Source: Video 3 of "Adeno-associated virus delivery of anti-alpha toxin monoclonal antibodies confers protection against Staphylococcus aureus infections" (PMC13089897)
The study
The authors give mice an adeno-associated virus carrying the gene for MEDI4893, a human antibody against Staphylococcus aureus alpha-toxin (AT), and test how treated and control mice respond to purified toxin and to infection.

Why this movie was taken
It follows fluorescent AT together with platelets in the living animal. The title card says "Untreated control", so this mouse did not receive the antibody vector. The liver of an anaesthetised mouse is filmed by spinning-disk intravital microscopy (10× according to the caption). Red: platelets (anti-CD49b; PE in the caption, AF647 on the title card). Blue: AT labelled with AF647. White: Kupffer cells, the liver's resident macrophages (anti-TIM-4, BV421). Dull green is not named for this movie; in the companion movies it is hepatocyte autofluorescence. Single panel, preceded by a title card. AT is injected intravenously at about 1 min. The recording lasts about 10 min (caption) or 11 min (title card); frame interval and scale are not given.

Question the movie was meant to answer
Where does labelled AT go in the liver after injection, and how do its distribution and the platelet signal change over time?

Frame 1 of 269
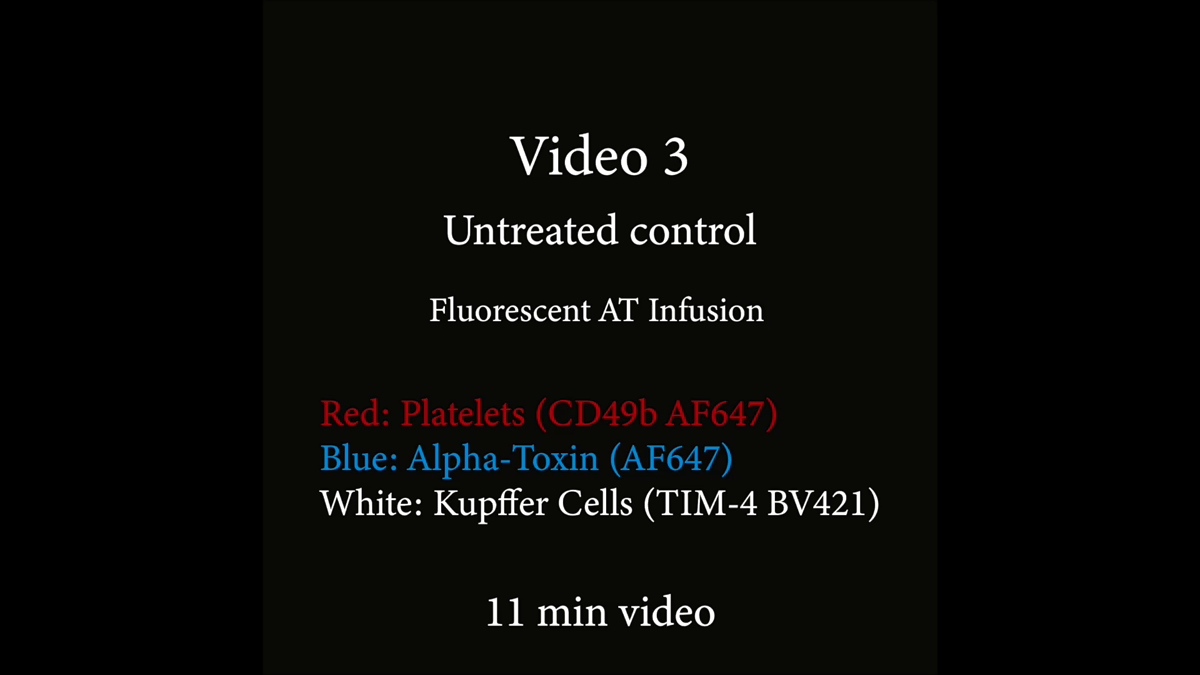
The liver filters blood through sinusoids, narrow capillaries lined by fenestrated endothelium that run between plates of hepatocytes. Kupffer cells, marked here by TIM-4, sit inside these channels and capture particles and bacteria from the slow flow. Platelets, marked by CD49b, normally pass through singly, touching Kupffer cells only briefly. *S. aureus* alpha-toxin is secreted as a soluble monomer; in other work it binds ADAM10 on host cells, assembles into a heptameric pore and lets ions, including calcium, cross the membrane. Platelets and endothelium carry ADAM10, and toxin-exposed platelets are known to activate and aggregate, which in the liver can block sinusoids and injure the tissue.

The experiment puts labelled toxin into the blood of a mouse that, as the title card confirms, did not receive the antibody vector, so no MEDI4893 should be present to neutralise it. It asks whether toxin stays in plasma, coats vessel walls, or collects on platelets or Kupffer cells, and whether platelets then accumulate.

No tissue is visible yet, so the resting state remains to be seen. The card assigns AF647 to both platelets and toxin; the caption's PE for platelets is more plausible, since a shared dye could not separate the two.

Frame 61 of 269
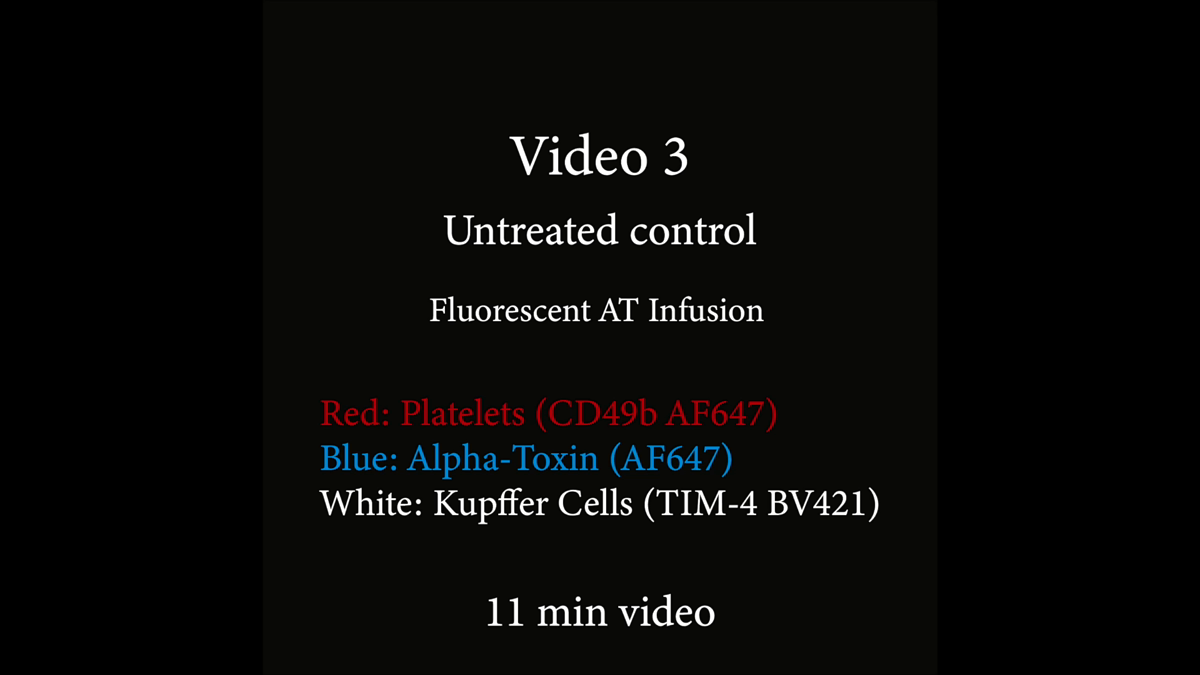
The liver has not yet been shown: the title card is still up, so this interval says nothing about platelets, Kupffer cells or toxin, and none of it counts as recorded time after the injection. Because the toxin goes in at about 1 min, the first tissue frames should still show the resting liver, and they will supply the baseline this mouse needs. The points to read there are how many platelets already sit in the sinusoids or against Kupffer cells, and how much signal the toxin channel carries before any toxin is present. Any toxin-channel signal at that stage would have to be autofluorescence or spill-over from another label, and only a rise above it could be credited to toxin arriving in the blood.

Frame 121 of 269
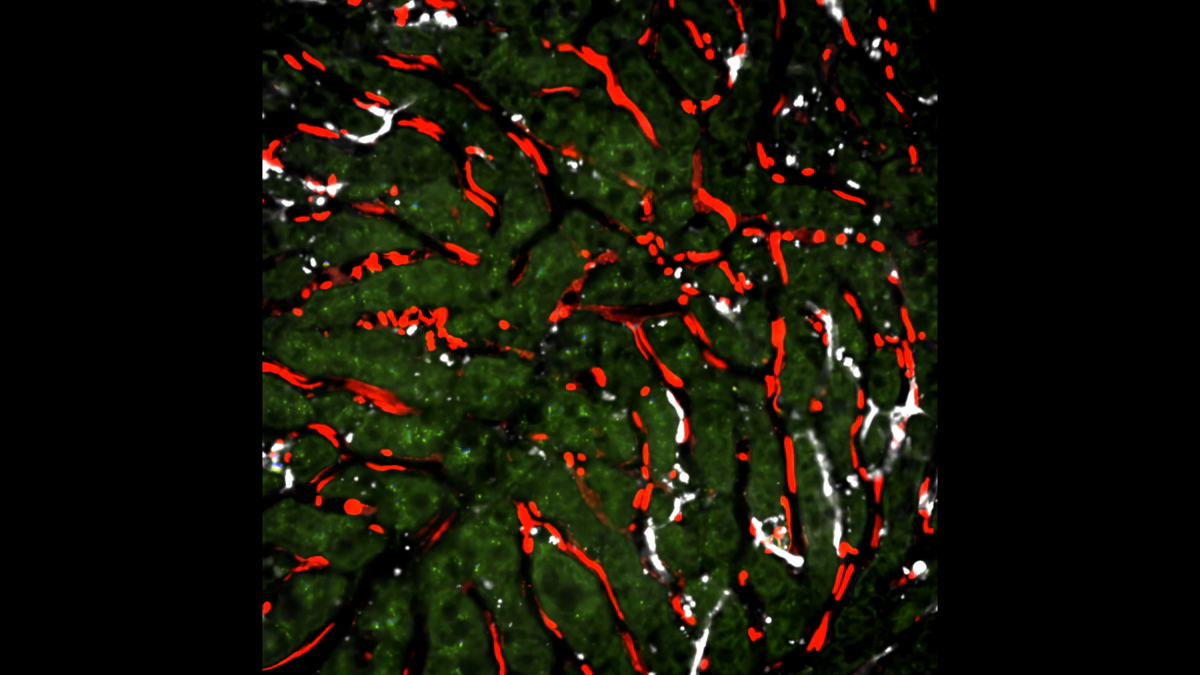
The liver appears here in what is probably its resting state: blood flows through open sinusoids, and no toxin can yet be seen in the plasma, on vessel walls or on Kupffer cells. The sinusoid lumens stay dark in the toxin channel. Its few faint specks lie among autofluorescent granules in the hepatocytes, so they are probably lysosomal autofluorescence and serve as the background level.

CD49b-positive platelets are already plentiful, some as separate ovals and others as long streaks aligned with the sinusoids. The streaks are probably platelets smeared by flow during the exposure, although stationary strings or clumps would look similar in one frame; only persistence at one spot would show arrest. Branched TIM-4-positive Kupffer cells line or span the sinusoids, and several have platelets against them, which fits the brief contacts known from other work. Platelet abundance or contact alone therefore cannot be credited to toxin.

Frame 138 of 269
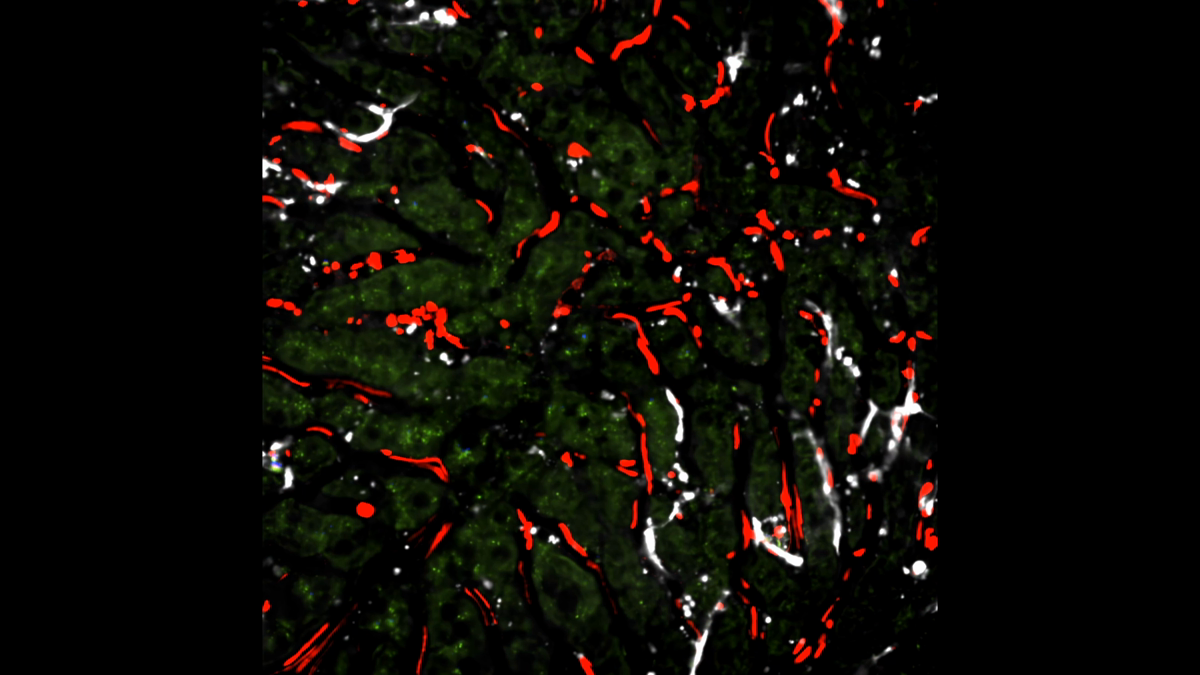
Much of the platelet population is still moving through open sinusoids, and no toxin is detectable yet. Several long CD49b-positive streaks have gone and others lie in new places, which supports the earlier reading that many were platelets carried by flow. Other platelets stay put: a cluster of rounded platelets beside small TIM-4-positive bodies and a beaded row in a neighbouring sinusoid largely persist. These are probably adherent or slowed platelets, a pre-existing retained pool that must not be credited to toxin.

Total platelet signal is lower, but hepatocyte autofluorescence has dimmed too, so bleaching or a small focus change could contribute, and the drop is not firm evidence of fewer platelets. The near-identical pattern late in the interval does not show arrest, since it may be one acquired image repeated.

Kupffer cells keep their shape and position. The toxin channel shows only the earlier faint specks, with dark lumens, consistent with the pre-injection baseline.

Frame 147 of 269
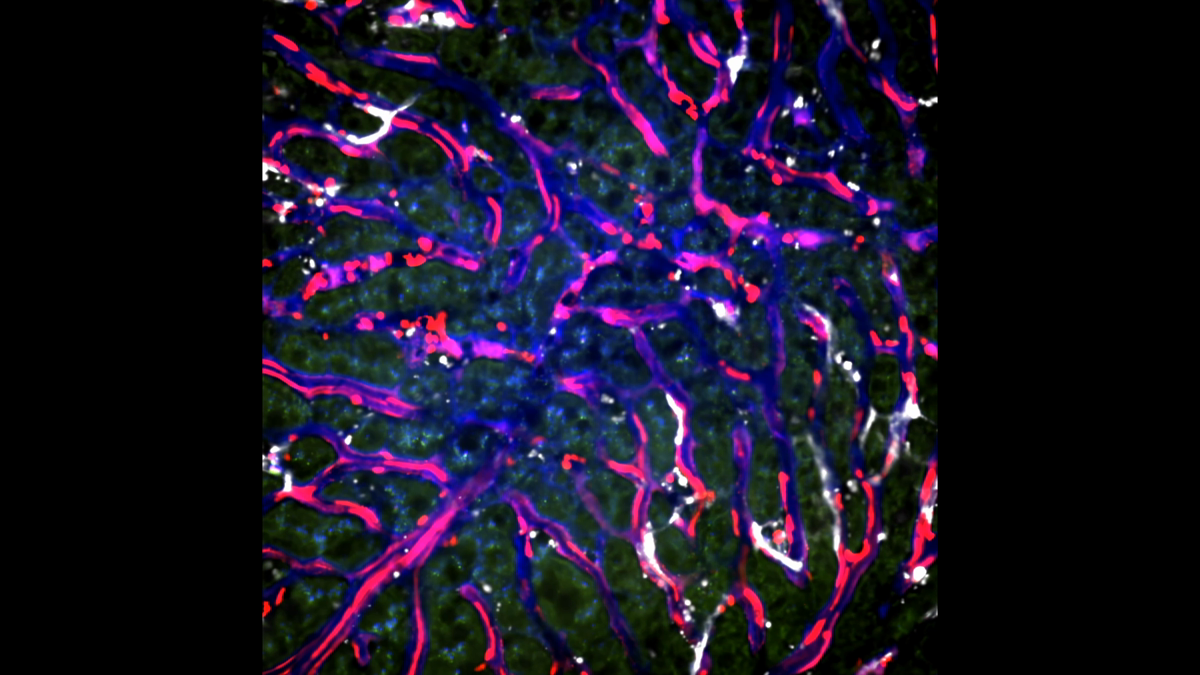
Labelled toxin has entered the liver circulation. Sinusoid lumens that were dark in its channel fill abruptly across almost the whole field between two successive acquired images, as expected if perfused sinusoids carry a soluble bolus. In the next image the signal has already dropped by about half in the outer sinusoids but by much less where sinusoids converge near the centre. Mixing into the wider blood volume, tissue binding and uptake could all contribute.

Toxin-channel signal also rises among hepatocytes, as fine lines and as new bright specks, several times more numerous near the centre than before. Most lie away from the autofluorescent granules, whose own signal has not risen. A small protein could pass through endothelial fenestrae and be taken up or bound there; out-of-focus plasma would add haze rather than discrete specks.

CD49b signal now forms longer, more continuous columns in many sinusoids, often overlapping toxin. This is probably early platelet accumulation, with some toxin perhaps bound to platelets; platelets in toxin-rich plasma, or spill-over between channels, would look similar. The pre-existing platelet cluster rearranges, and a diffuse plug-like patch appears next to it. Arrest is unproven, because apparent persistence partly reflects repeated images. Kupffer cells keep their shape without obvious preferential toxin capture, though their bright label could mask it.

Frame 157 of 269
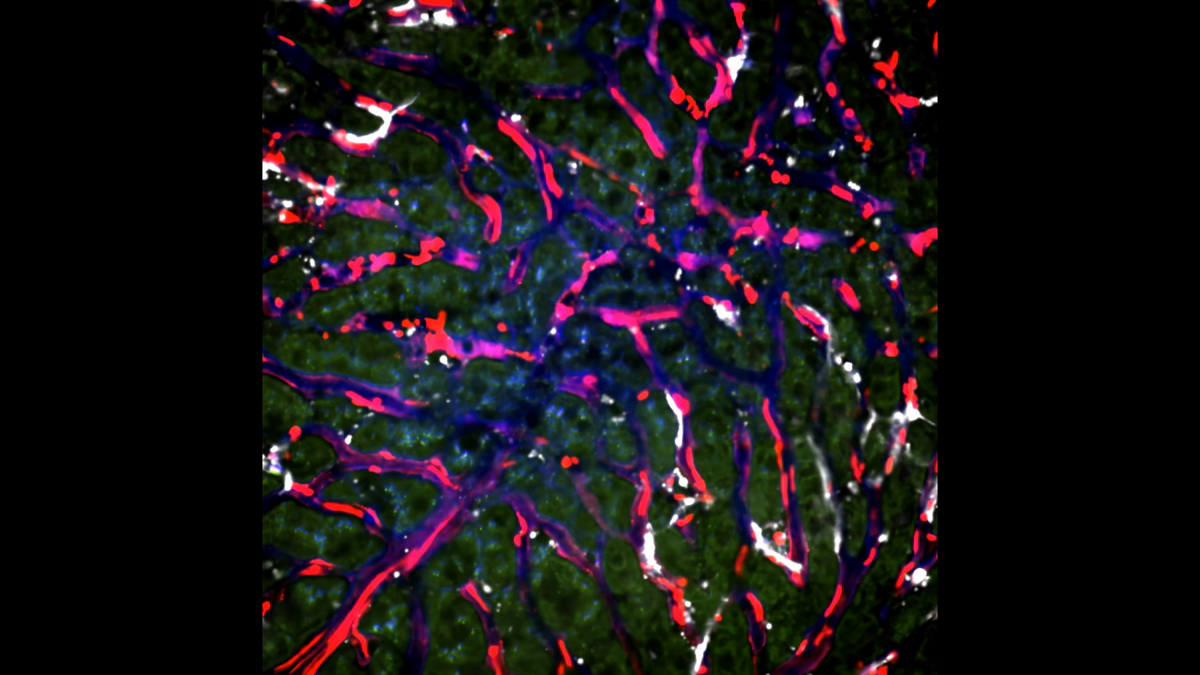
Labelled toxin is leaving the circulating plasma while some platelet masses and fine deposits in the tissue keep their toxin signal. Toxin in sinusoid lumens falls by about half again but remains above baseline, as expected from continued mixing, tissue binding and uptake; bleaching may add to the fall. The specks among central hepatocytes lessen far less, which favours toxin held there over a blur of plasma.

The plug-like patch beside the original platelet cluster, and several CD49b-positive columns near the middle of the field, persist through successive distinct images. This strengthens the case for local retention, though some columns could be steady streams of platelets. Toxin remains relatively high in these diffuse masses, whereas many bright separate platelets show little. Simple spill-over from the platelet label therefore explains the overlap poorly; toxin bound to platelets or trapped in slow plasma is more likely.

Blockage is not general: platelets elsewhere change position, and one forked sinusoid loses most of its long streaks, so flow probably continues through open channels. Kupffer cells keep their shape, with no clear toxin build-up.

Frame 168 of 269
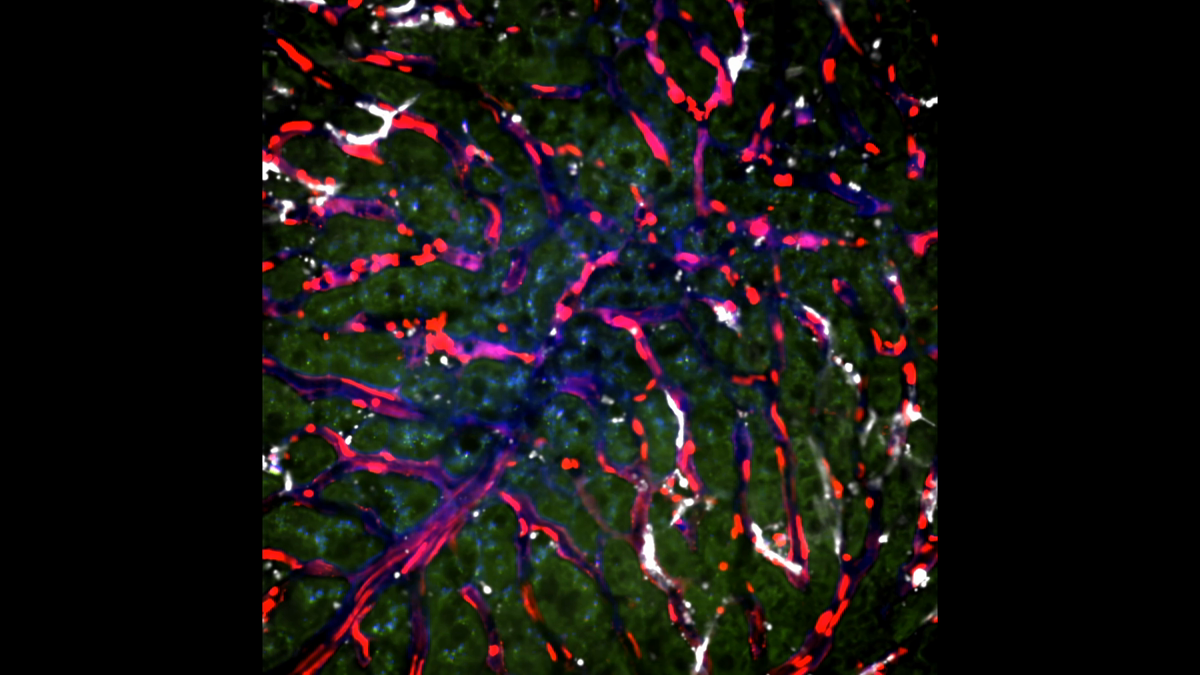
Platelets are still exchanging through much of the sinusoidal network, while a smaller set of toxin-bearing masses stays in place. There is effectively one new acquired image here, and in it many long CD49b-positive columns have given way to separate ovals or shorter streaks at new positions. The horizontal column near the middle has lost platelet signal from much of its length, so part of what looked retained earlier was probably a moving stream or a loose, reversible aggregate. Parallel strands in the wide vessel also shift, consistent with continued flow.

The plug-like patch beside the original platelet cluster and the curved column nearby persist and keep their toxin signal. These remain the best candidates for arrested platelets that bind toxin or trap toxin-rich plasma.

Free toxin continues to decline in open sinusoids, especially peripheral ones, where many isolated platelets carry little detectable toxin. Specks among central hepatocytes do not decline with it. They are several times more numerous than before injection, and most lie away from autofluorescent granules, so toxin is probably bound or taken up by hepatocytes or the cells lining them; the label alone cannot show which. Kupffer cells show no clear change, except that a small TIM-4-positive process near the branched Kupffer cell stays toxin-positive.

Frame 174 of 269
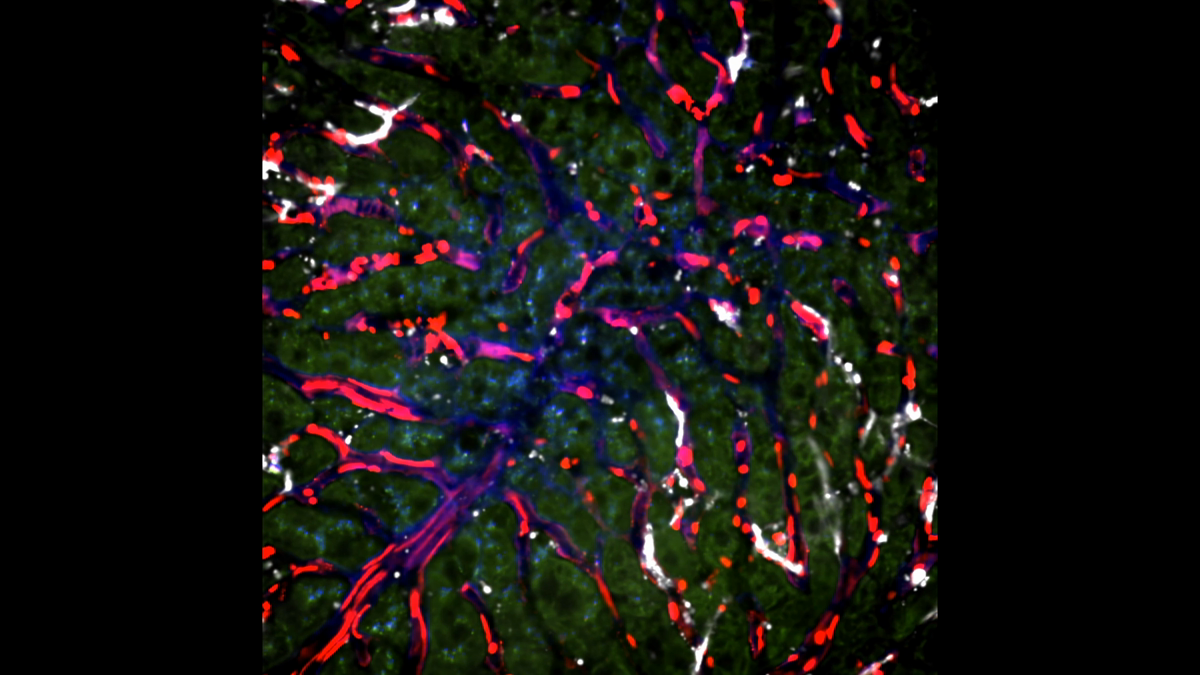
Flow still clears and refills many sinusoids while a few toxin-bearing segments stay occupied. There is again only one new acquired image, so the later lack of movement is not evidence of arrest. A curved column below the centre has lost most of its bright CD49b signal, leaving a dim toxin-positive lumen, whereas a vessel near the original platelet cluster has gained long, thick streaks. Both fit passing streams or loose aggregates.

The plug-like patch persists with its toxin signal, but a gap now separates it from the reshaped platelet cluster, so this retained mass is being remodelled. A straight, diffuse CD49b- and toxin-positive column above the centre also persists. Another such segment shows dark cross-bands, probably unlabelled red cells stacked in slow or stopped blood, which would favour trapped plasma over solid platelet packing.

One Kupffer cell has a broader platelet mass alongside it; whether this is adhesion or passage is unresolved. Plasma toxin keeps falling and has nearly gone from the outer sinusoids, while the central ones keep a clear residue. Kupffer cells keep their shape without obvious toxin build-up.

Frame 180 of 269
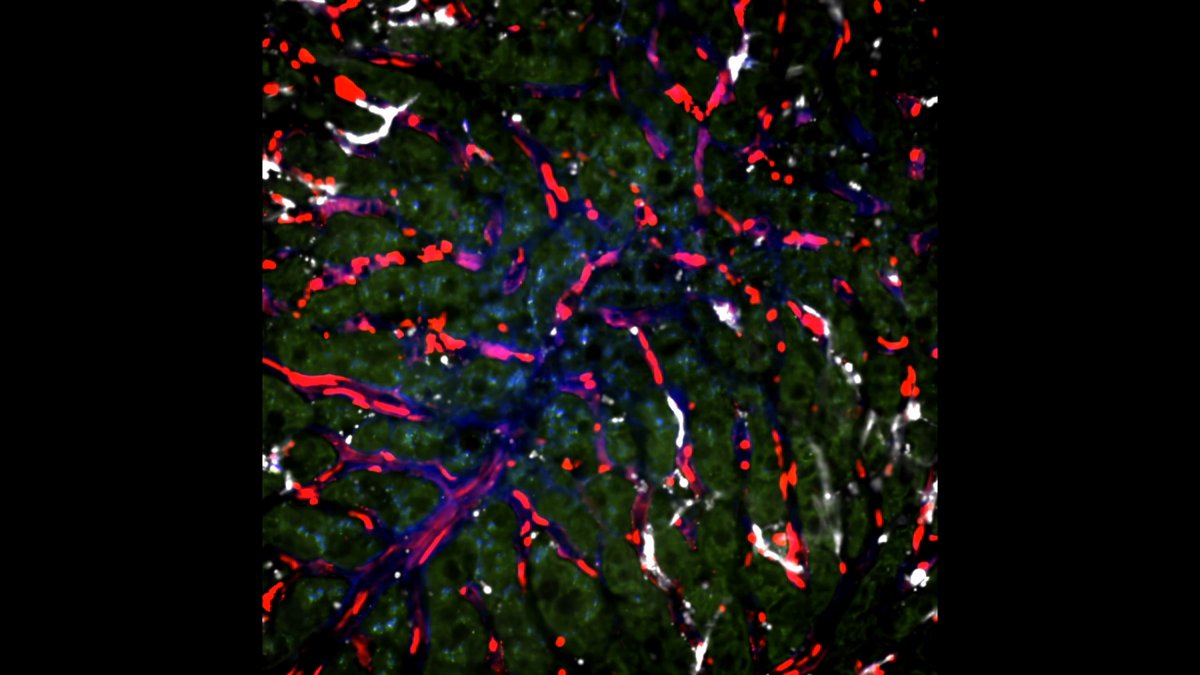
Free toxin has dropped to near background in the outer sinusoids, while the central ones keep roughly 40% of their peak signal. Toxin seen from here on is therefore probably mostly retained: bound to vessel walls, tissue or platelets, or held in slow blood.

Retained and flowing blood now sit side by side. Only one new image was acquired, so the later stillness adds nothing. In it, the cross-banded segment stays in place with its dark bands, which strengthens the idea of stacked red cells in near-stationary, toxin-containing plasma. The plug-like patch also keeps its toxin signal, as does the diffuse segment ending the beaded platelet row, whereas the adjoining platelet cluster again changes shape. Elsewhere, the wide vessel loses many long CD49b-positive strands, and two dim toxin-positive lumens gain platelet streaks, consistent with continuing flow.

A large, compact CD49b-positive body appears at the tip of a branched Kupffer cell as platelet signal along that cell's sides fades. It could be an aggregate caught there or one passing by. The broader mass beside another Kupffer cell persists, favouring adhesion. The Kupffer cells keep their shape, without clear toxin build-up in most.

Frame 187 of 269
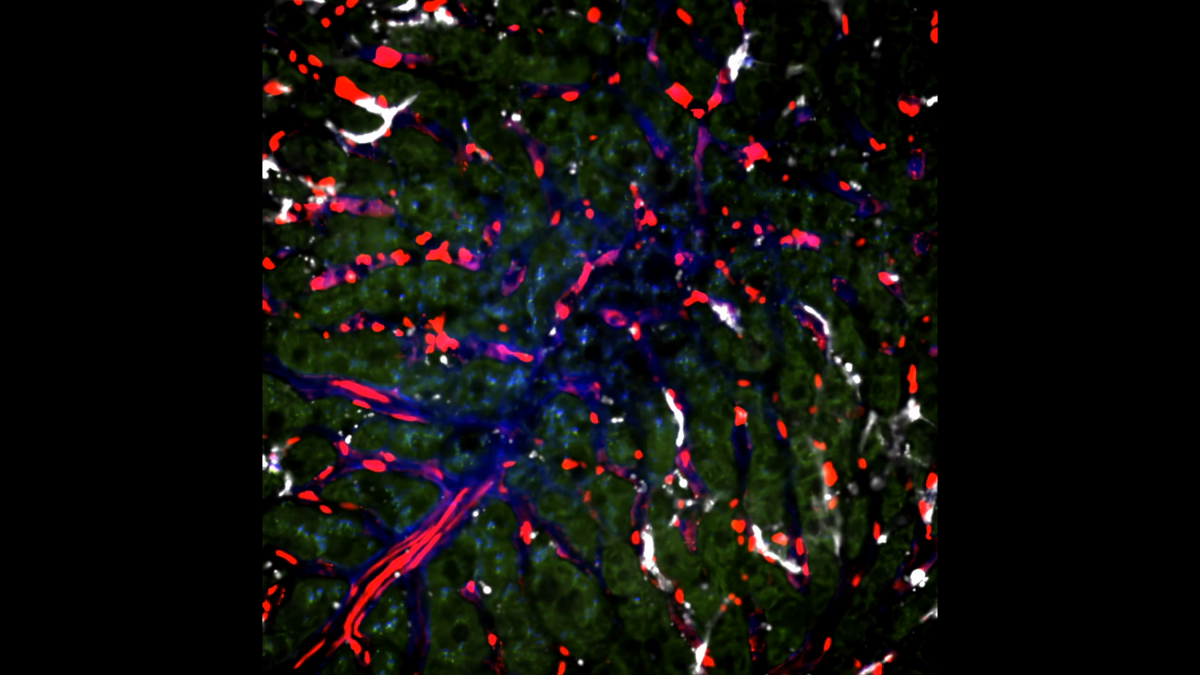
Platelets now travel through open vessels in larger streams and clumps, while a few masses remain lodged. The wide vessel, which had lost its strands, refills with parallel CD49b-positive streaks that lengthen and spread along its course over two new acquired images. This fits renewed flow, probably of platelets or loose aggregates. Compact bodies in side branches and sinusoids appear, then leave or shrink, suggesting that some clumps are mobile or reversible.

By contrast, the large body at the branched Kupffer cell's tip holds its place in both new images, now favouring capture there over passage. Platelet signal beside another elongated Kupffer cell shrinks, so not every contact lasts. The plug-like patch and curved column also persist with toxin signal.

Toxin outlines the wide vessel's margins more strongly than parts of its core. It may coat endothelium, but a red-cell-poor plasma layer along the wall would look similar. Kupffer cells still show no clear toxin build-up.

